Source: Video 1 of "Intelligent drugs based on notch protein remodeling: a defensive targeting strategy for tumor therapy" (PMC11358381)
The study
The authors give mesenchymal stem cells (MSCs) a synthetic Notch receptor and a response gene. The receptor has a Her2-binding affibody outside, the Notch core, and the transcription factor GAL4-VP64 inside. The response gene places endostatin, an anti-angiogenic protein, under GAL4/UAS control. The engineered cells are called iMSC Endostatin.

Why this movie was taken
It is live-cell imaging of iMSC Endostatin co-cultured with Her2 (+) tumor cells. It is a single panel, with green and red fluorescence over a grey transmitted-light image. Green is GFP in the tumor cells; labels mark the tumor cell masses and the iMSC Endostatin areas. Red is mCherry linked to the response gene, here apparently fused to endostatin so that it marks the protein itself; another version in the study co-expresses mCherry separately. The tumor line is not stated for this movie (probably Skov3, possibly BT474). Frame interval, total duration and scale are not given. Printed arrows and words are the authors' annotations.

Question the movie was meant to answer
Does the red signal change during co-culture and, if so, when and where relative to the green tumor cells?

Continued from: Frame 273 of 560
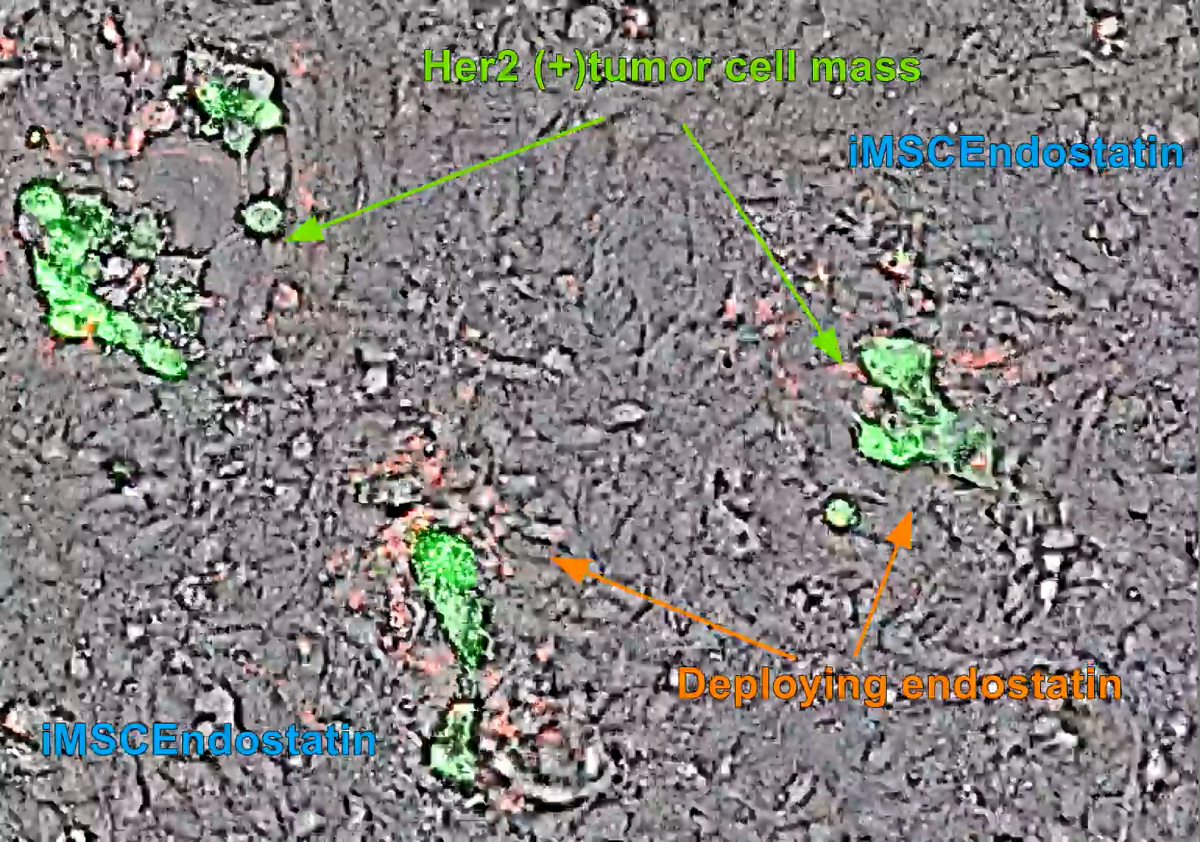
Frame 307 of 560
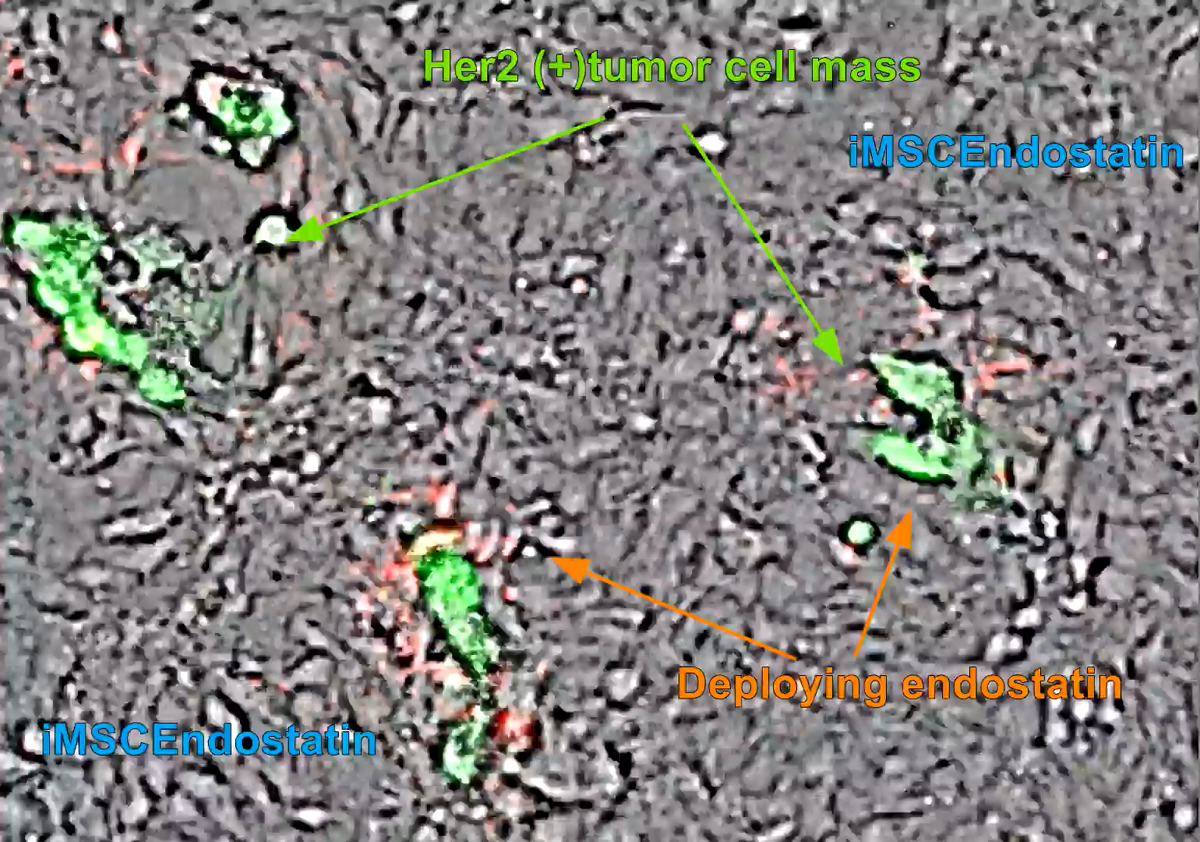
The stem cells' response gene stays on at the tumor borders and gains further, mainly around the lowest island. mCherry now outlines spread, branching processes there, most clearly beside the upper cluster, along the lowest island's flank and outside the right-hand island. That shape suits living stem cells expressing the fusion better than debris or autofluorescent dying cells, although image smoothing exaggerates the streaks. At the lowest island's upper end, mCherry overlaps GFP as a cap, where a stem cell probably lies against or over tumor cells; uptake remains possible. Beside its lower lobe, scattered mCherry gathers into one bright, compact body as the vacuolated structure flattens or breaks up, so rounding could concentrate existing protein without new synthesis.

The right-hand island's lobes move apart along a cleft, still joined on one side. In the left-hand band, the mCherry focus that began at the inner edge persists as an overlap with GFP, and a separate compact mCherry-positive body sits just outside the opposite edge. A lasting contact or uptake therefore stays possible. The weakly GFP-positive cells beside the band lie as a granular, partly rounded group, and the thread between upper cluster and round cell is lost. The tumor remains GFP-positive and is remodeling, with no clear killing.

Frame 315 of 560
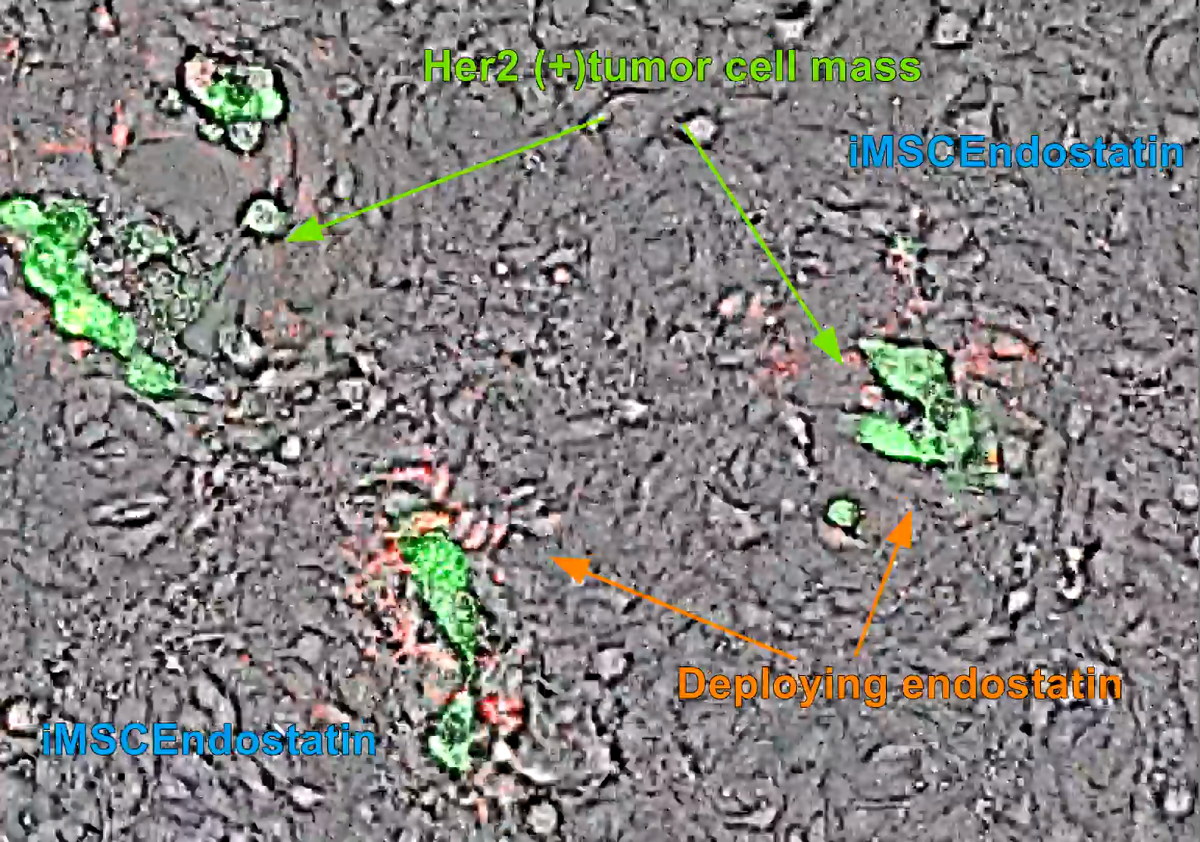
The stem cells' response gene holds at its earlier level in this short interval, with mCherry still confined to the tumor borders. Around the lowest island's upper end and flank it separates into more distinct grains and short processes, and the compact body beside the lower lobe persists. A simultaneous sharpening of the image could account for this, so I would not infer new synthesis. Small mCherry-positive bodies show at the mouth of the right-hand island's cleft, probably responding stem cells or their fragments against the tumor surface.

The left-hand island's weakly GFP-positive part remains a cluster of granular, partly rounded cells, perhaps stressed or vacuolated. A slender process links this region toward the round, weakly GFP-positive cell nearby, which had earlier been tied to the upper cluster. The round cell has thus probably exchanged one tumor neighbour for another, possibly through an adhesive tether, though the owner of the process is unclear. The bright band beside them stays cohesive and the right-hand lobes remain joined, so tumor killing is still not evident.

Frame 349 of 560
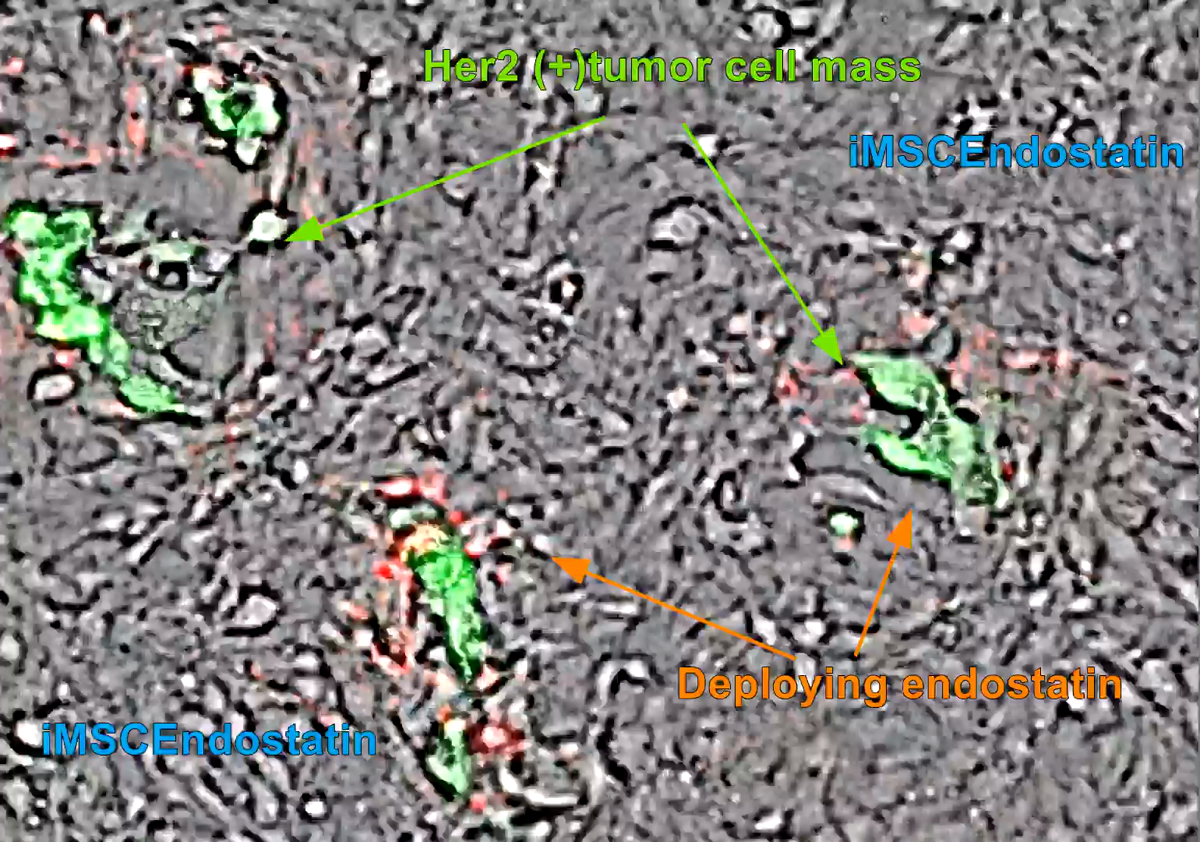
The stem cells' response stays local but is spreading to the islands that had shown less of it: mCherry roughly doubles around the upper cluster and the left-hand band and rises modestly beside the right-hand island. A gain of this size at several borders points to continuing synthesis rather than rearranged protein alone. Around the lowest island the increase is smaller, and mCherry gathers into fewer, brighter foci along its flank and at its upper end, although the late image smoothing merges grains. Concentration of existing fusion protein in secretory or lysosomal compartments, or in contracting processes, could explain that pattern. The overlapping cap remains, which favours a lasting stem-cell contact or uptake over a chance crossing.

The right-hand island stays joined as its weakly GFP-positive trailing sheet draws into a tapered end, probably through actomyosin contraction. The left-hand band also tapers at its lower tip, where spindle-shaped stem cells converge and faint mCherry recurs. Its weakly GFP-positive neighbours briefly form a granular sheet with a taut edge toward the round cell, so they can respread. The bright tumor bodies remain GFP-positive, without clear killing.

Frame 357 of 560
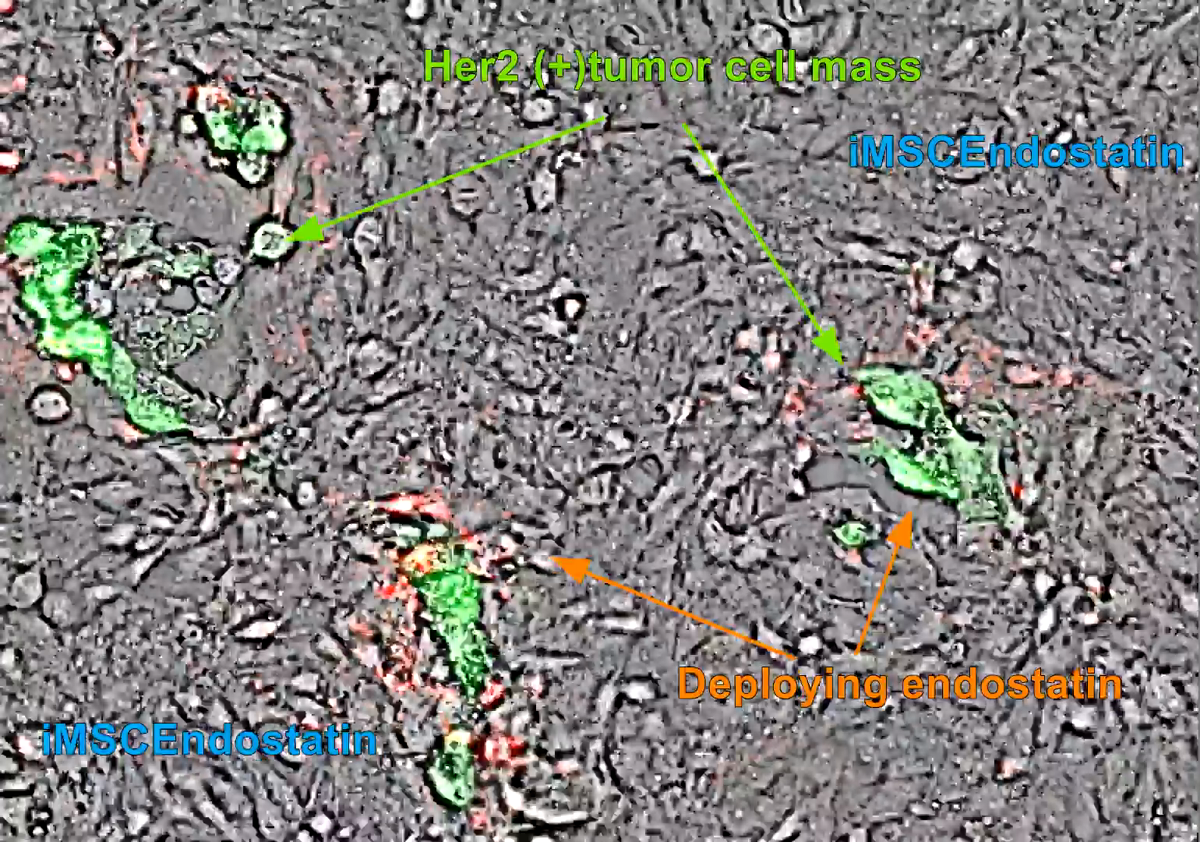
The stem cells' response stays local and shows no clear overall rise in this short interval. Around the lowest island, mCherry again resolves into many grains and short processes along the flank and upper end, so the "fewer, brighter foci" I described were at least partly a product of image smoothing. The overlapping cap and the compact body beside the lower lobe persist, consistent with lasting contact or stored fusion protein. Small mCherry spots now also sit on the upper cluster's edge and at the top of the lower lobe, where stem-cell processes may touch or overlie tumor cells; uptake is also possible.

The left-hand island's weakly GFP-positive region now reads as a mixture: small rounded cells lie in a row toward the round cell, beside a granular, flattened patch. A dark, refractile cell there is no longer distinct, but this appears with an abrupt sharpening, so respreading or breakdown cannot be timed. The bright band and joined right-hand lobes retain GFP, without clear killing.

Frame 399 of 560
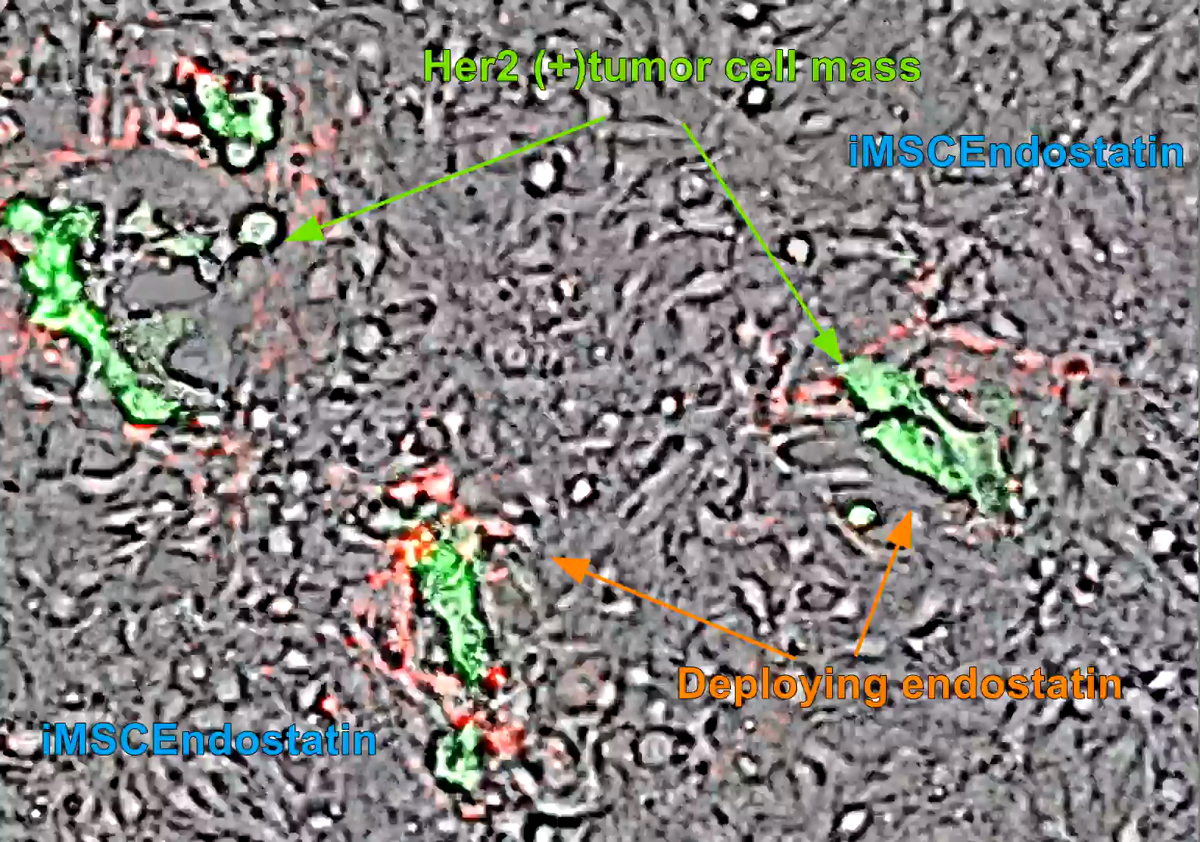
The left-hand island's weakly GFP-positive cells pull apart: a small gap among them widens early into a smooth, apparently cell-free space, then changes more slowly. One group stays as a chain bridging the bright band and the round cell, while the granular patch draws back against the band. Actomyosin tension acting on weak junctions probably opens the gap, although a very thin, flat cell could still cover it. The right-hand lobes draw together into a slimmer body along a narrow cleft, taking in much of the trailing sheet.

The stem cells' response rises at the same time. Around the left-hand band mCherry more than doubles, and it gains by roughly a third around the upper cluster and right-hand island, while the already strong lowest island changes little. The border cells are therefore still accumulating the fusion protein. mCherry lies beneath the band's tip, along processes outside the right-hand island and around the lowest island's neck, perhaps as responding cells crowd in. A rounded, faintly mCherry-positive cell beside the upper cluster lasts for much of the interval, then is no longer distinct; division, detachment or respreading could explain this, but late smoothing obscures its fate. GFP retention still argues against widespread killing.

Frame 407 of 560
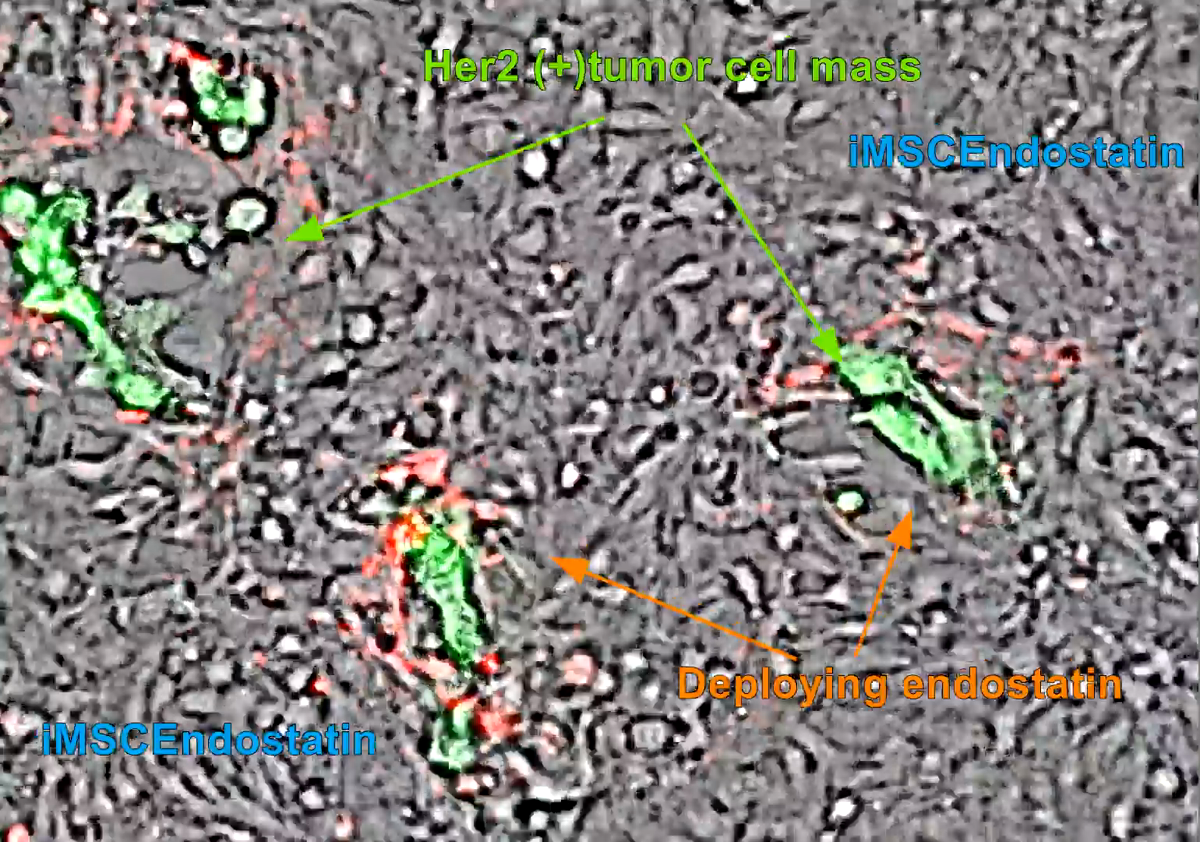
The co-culture makes no clear biological step in this short interval. Most of the apparent movement is shared by the tumor islands and the stem-cell layer alike, so it reflects a shift of the whole field rather than migration.

The left-hand island keeps the opening among its weakly GFP-positive cells. The chain to the round cell still spans it, and the granular patch stays against the bright band. The surviving junctions therefore carry whatever tension is present, without breaking or pulling the gap shut. The right-hand lobes also stay joined beside their narrow cleft.

The stem cells' response holds at the same borders: mCherry persists beneath the band's tip, outside the right-hand island, and along the lowest island's flank, neck and overlapping upper cap. That stability suits continued contact-driven expression, but protein made earlier and cleared slowly would look the same. Small changes in grain accompany the sharpened image and do not show new synthesis. The bright tumor masses retain GFP, again without clear killing.

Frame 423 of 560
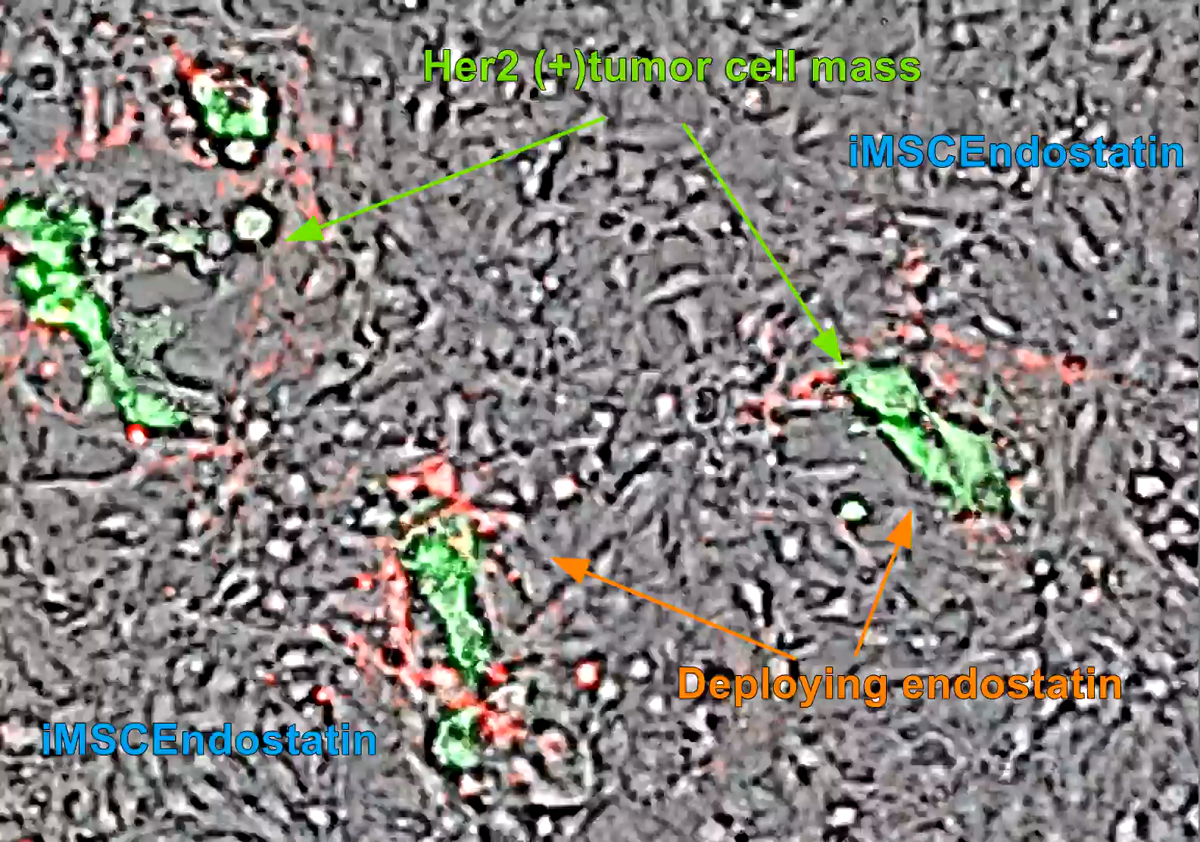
The tumor islands keep their architecture while the stem cells' mCherry both rises modestly and is redistributed at the contacts. The gain is clearest around the left-hand band, at about a third, with smaller increases at the other islands; the two ends of the interval are equally smooth, so blur does not explain it. Beneath the band's tip, a short mCherry streak is replaced by a compact focus that persists, and a thin mCherry-positive process later lies beside it. A responding cell's edge may be rounding or retracting there, or fusion protein may be gathering in vesicles. A small overlapping focus also appears within the band, where an overlying process or uptake is possible.

The lowest island's upper cap now shows less mCherry-GFP overlap, so my case for a lasting contact or uptake there is weaker; mCherry still surrounds its flank and neck. The right-hand lobes appear more closely joined as their cleft becomes less distinct, probably through cohesion. The left-hand chain and gap persist, so its junctions still hold. GFP is retained in the main masses, without clear killing.

